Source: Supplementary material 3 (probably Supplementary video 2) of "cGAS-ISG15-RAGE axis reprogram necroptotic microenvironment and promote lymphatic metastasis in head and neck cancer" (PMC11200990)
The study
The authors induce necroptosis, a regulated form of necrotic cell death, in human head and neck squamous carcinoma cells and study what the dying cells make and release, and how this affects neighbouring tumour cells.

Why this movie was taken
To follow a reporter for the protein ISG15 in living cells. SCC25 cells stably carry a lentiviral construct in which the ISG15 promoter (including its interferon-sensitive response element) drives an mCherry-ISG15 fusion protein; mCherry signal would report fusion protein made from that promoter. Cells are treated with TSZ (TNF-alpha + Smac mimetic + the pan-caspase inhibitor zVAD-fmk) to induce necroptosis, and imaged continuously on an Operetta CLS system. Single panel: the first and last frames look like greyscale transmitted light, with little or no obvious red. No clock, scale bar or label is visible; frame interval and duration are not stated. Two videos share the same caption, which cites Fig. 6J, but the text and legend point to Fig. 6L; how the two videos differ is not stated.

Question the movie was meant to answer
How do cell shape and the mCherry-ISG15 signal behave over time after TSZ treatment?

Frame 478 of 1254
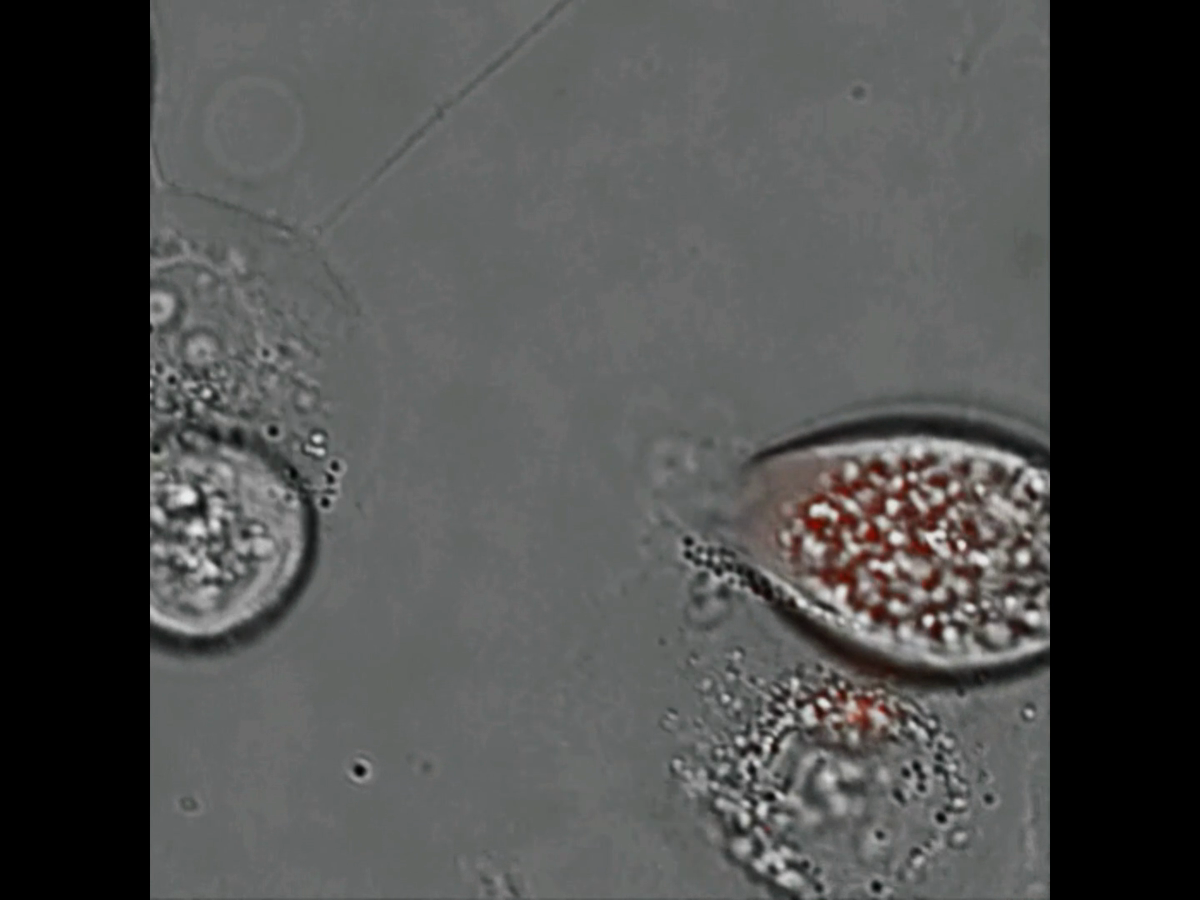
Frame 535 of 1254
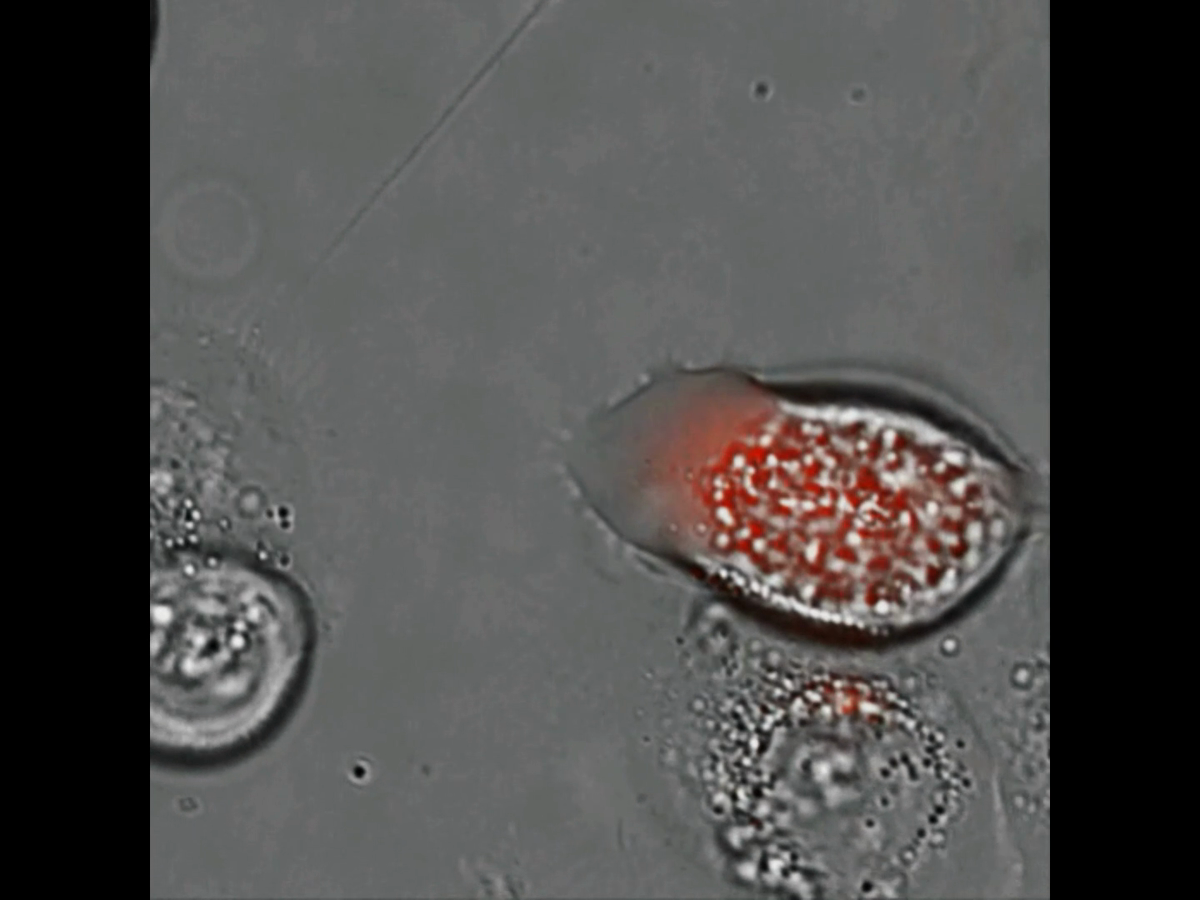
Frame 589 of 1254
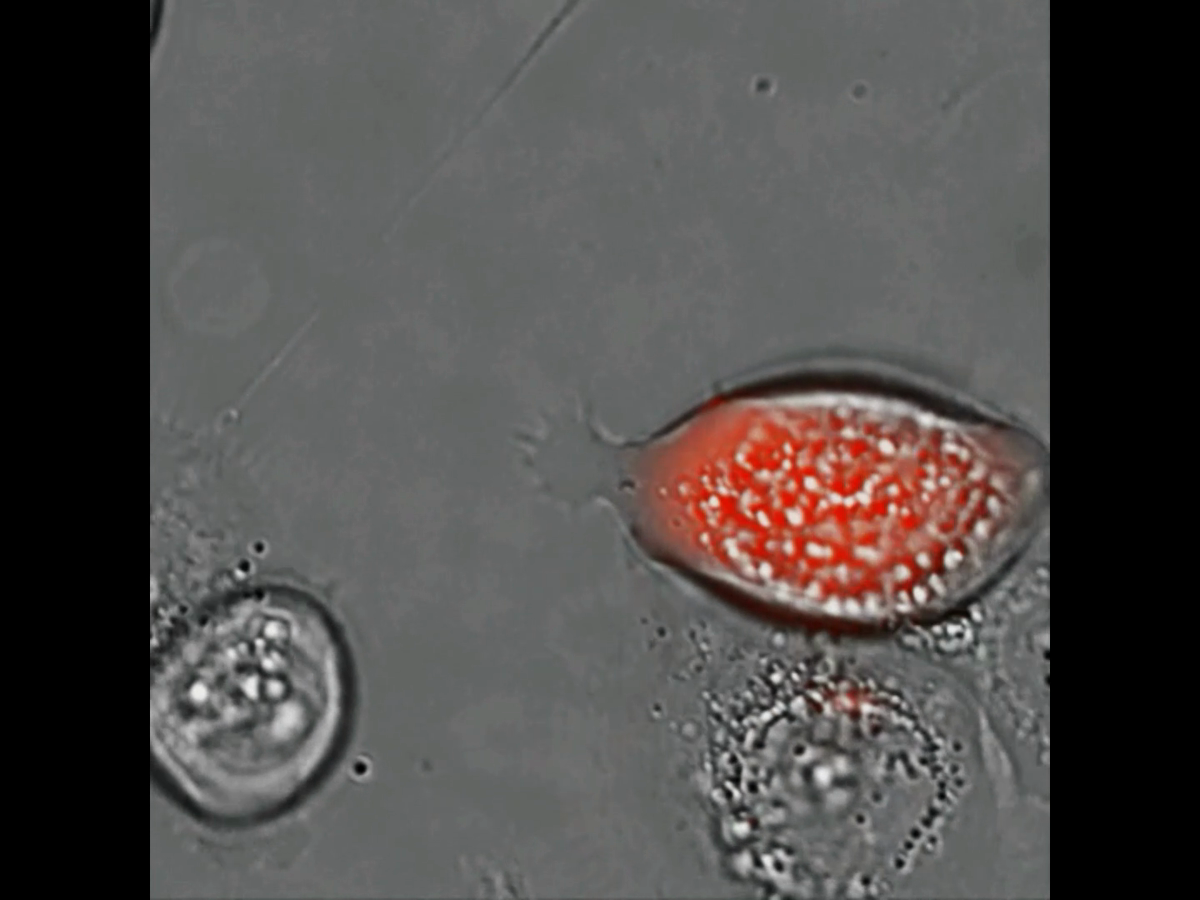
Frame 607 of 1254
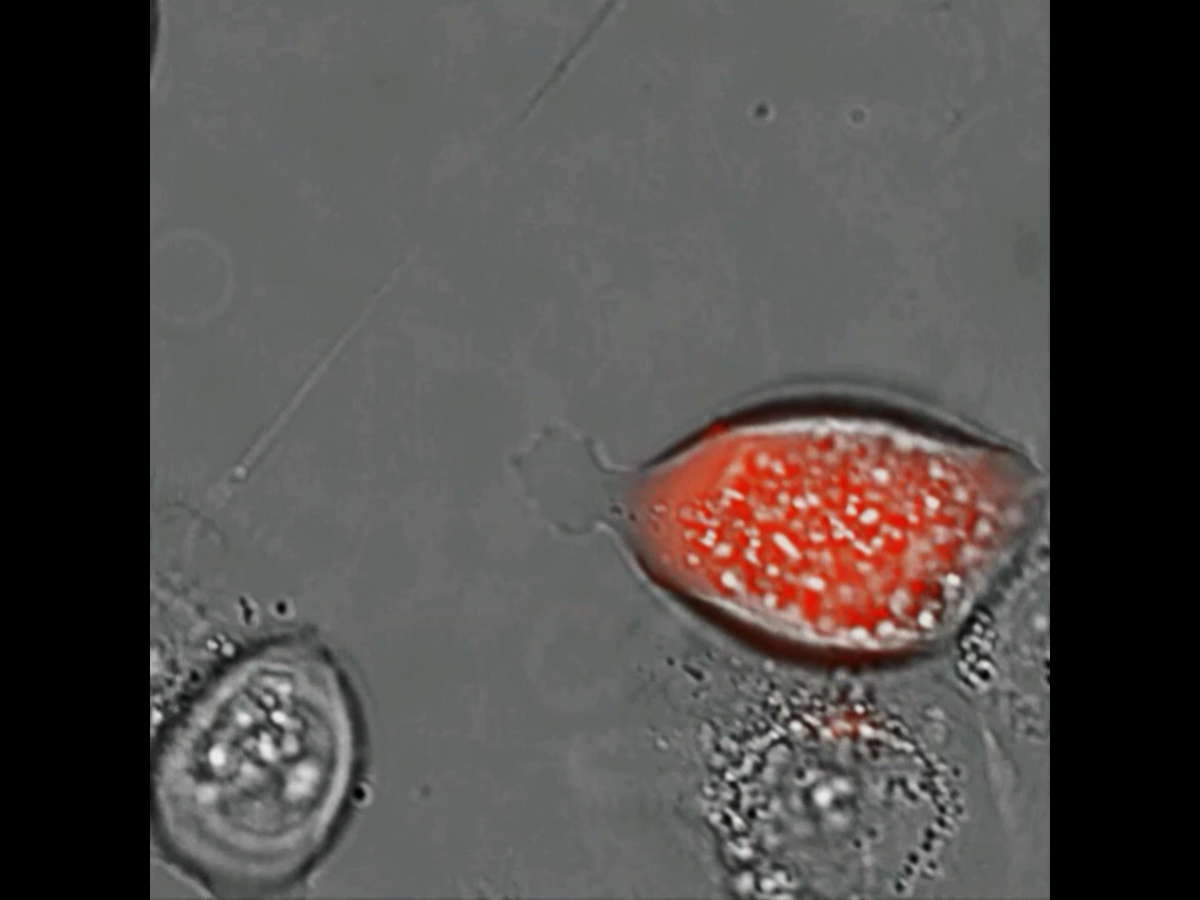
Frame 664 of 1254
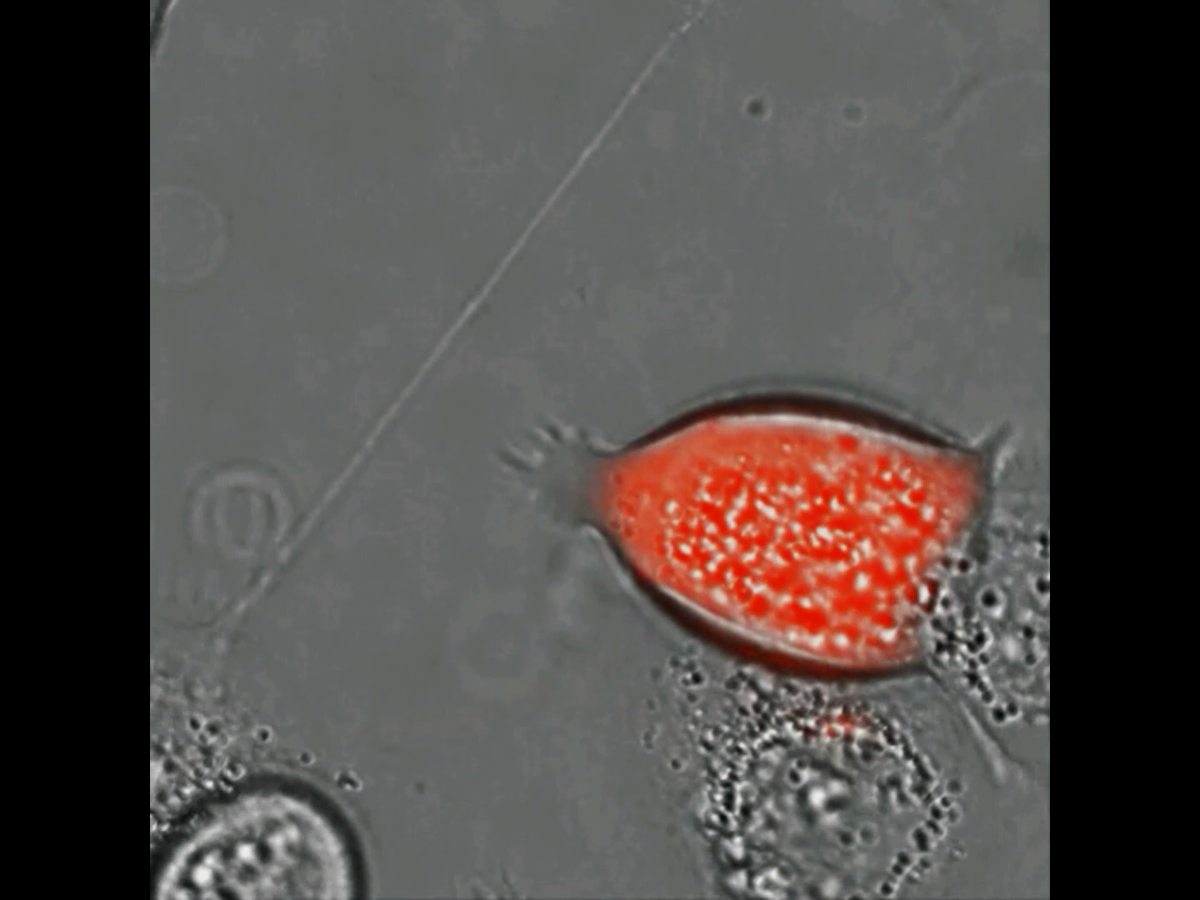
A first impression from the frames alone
Two adjoining cells probably die in opposite ways: a slow swollen stall without diffuse reporter, and an abrupt burst without prior ballooning. Seen: the flat neighbour stays spread, its organelles stop rearranging (about 500-720), and only later does a smooth swollen outline appear (from about 800), which persists to the end. The positive cell rounds, keeps moving its organelles at nearly constant size, and loses refractility and nearly all signal between 1045 and 1051; clear bubbles become prominent afterwards. Inference: organelle arrest long before swelling suggests energy or transport failure first, whereas the positive cell stays active until rupture. Adhesion state, MLKL activity or membrane repair could decide the route. A different cause of death in the neighbour, or death starting before it entered the field, is possible.

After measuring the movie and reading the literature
Dying cells can slow inside before bursting
Two touching cancer cells die in different-looking ways, but in the paper's second movie two cells, one with and one without reporter, slowed inside first and then burst suddenly, so slowing and bursting are not opposite routes.

No dye, inhibitor or untreated movie exists here, so the cause of either death cannot be tested. What follows concerns order and appearance in a few cells.

Two adjoining SCC25 cells look very different as they die under TSZ. One fills with mCherry-ISG15, rounds up and bursts. The other lies flat beneath it, without diffuse reporter, and slows down inside.

Most of the observation is in the pixels. The flat cell's granule pattern is nearly unrecognisable after 30 frames at 400-440 (correlation 0.17) but largely unchanged after 600 (0.82 rising to 0.93). Over 150 frames it still drifts (0.69-0.77), so it is strongly slowed rather than frozen. The positive cell stays mobile to the end (150-frame value 0.33), does not grow in projected area, and loses 91% of its red between 1045 and 1048. 'Swollen' needs correcting: the flat cell's margin is faintly visible by 680-760 and does not widen along the rays measured. The clear late event is granules filling the empty periphery from about 930. Part of the cell is out of view.

The opposite-routes interpretation is not supported. Of three tracked bursting cells in the two movies, two slowed first. One, with no detectable red, slowed to the neighbour's level (0.71), kept its bright rim and burst at 793-796, about 200 frames later. The other, reporter-positive, reached 0.74 before bursting at 1021-1027. The third, the main positive cell, did not slow. Slowing is therefore compatible with bursting, and bursting does not need visible reporter. Nor does slowing prevent reporter: the second cell kept accumulating red while already quiet. A single lytic programme with differently spaced steps is my preferred inference at about 60%; the mobile third cell and the neighbour that never visibly burst count against it, and two true routes remain possible.

The paper reports swelling, disconnection and rapid release of reporter; Fig. 6L follows one cell of the other movie, and Fig. S4F shows mitochondrial DNA staining, not this comparison. I found no account of internal slowing in the passages read. Nearest in print is pyroptosis, where movement stops before lysis (PMC5682879); burst and sustained release among necroptotic cells are also known (PMC6203740). What is left is small: internal slowing before visible rupture in two of three cells. A permeability dye with many more cells would show whether it matters.

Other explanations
1. Neighbour permeable early (about 450-620), later changes being slow remodelling of a corpse (about 45%; compatible with the best explanation). For: strong slowing, no recovery, no diffuse red. Against: no step in perinuclear texture at slowing (SD 26-27 throughout); no dye.

2. Energy or transport failure with an intact membrane, then late change, as the first reader inferred (about 35%; also compatible). For: one cell in the other movie slowed for about 200 frames with its bright rim kept. Against: that cell burst, so this does not make an opposite route; rim brightness is not a permeability test.

3. Two molecular routes set by MLKL activity or membrane repair (about 20%). For: burst and sustained release are published; main positive and neighbour differ clearly (150-frame 0.33 against 0.69-0.77). Against: 2 of 3 bursting cells also slowed; no marker.

4. Non-necroptotic death or light/handling damage (about 10%). Not testable; no untreated movie.

5. Measurement artefact (about 5%): round cells may score low by rotation or defocus. Against: round cells score 0.71 and 0.74 when quiet, and the flat neighbour scores low when active. The ruptured main cell still scores only 0.44 at 150 frames, so the score is not an absolute test of death.

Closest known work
Nearest: PMC5682879 (opened). In pyroptotic macrophages cessation of movement, loss of mitochondrial activity and swelling coincide with permeabilisation and precede lysis by minutes. Same: movement stops before lysis. Differs: pyroptosis, dye-timed, whole-cell movement.
PMC6203740 (opened): necroptotic L929 cells release HMGB1 in burst (about 7 min) or sustained (about 109 min) mode. Same: two kinetics among single necroptotic cells. Differs: DAMP release, not organelle motion.
PMC10657445 (opened): metabolic death precedes NINJ1-dependent permeabilisation. Differs: ferroptosis, parthanatos and other necroses.
PMC12779560 (opened): SIGLEC12 loss leaves ballooned necroptotic HT-29 cells. Differs: knockdown.
PMC6294780 (opened): organelle commitment before sudden rupture in pyroptosis.
PMC6994697 (abstract only): quantitative-phase dynamics of lytic death.
Left as new: only that 2 of 3 bursting TSZ-treated SCC25 cells slowed internally before visible rupture.

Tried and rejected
Against my first reading: 'frozen' was too strong. Over 150 frames the slowed cells still change (0.69-0.77 neighbour, 0.71 and 0.74 the two bursting cells), and the main positive cell did not slow before bursting (0.33). Early 150-frame values rest on only 3 overlapping pairs.
Fixed-ROI correlation in the other movie gave false drops with stage movement, replaced by tracking; one script returned nothing. The pale cell of the other movie slowed only moderately (30-frame 0.66 to 0.86, but 150-frame 0.46 (3 pairs) to 0.28) and lost tracking quality after 980, so it is not counted. The dip of the other positive cell at 980 (0.48) includes its rupture inside the 30-frame lag. Its red falls from about 7.2M to 5.1M before rupture: leak, thinning and focus cannot be separated. Rejected: lateral ballooning of the neighbour on the rays measured, pre-rupture area growth of the main positive cell, spliced frames, the red spot as release, conversion to hours.

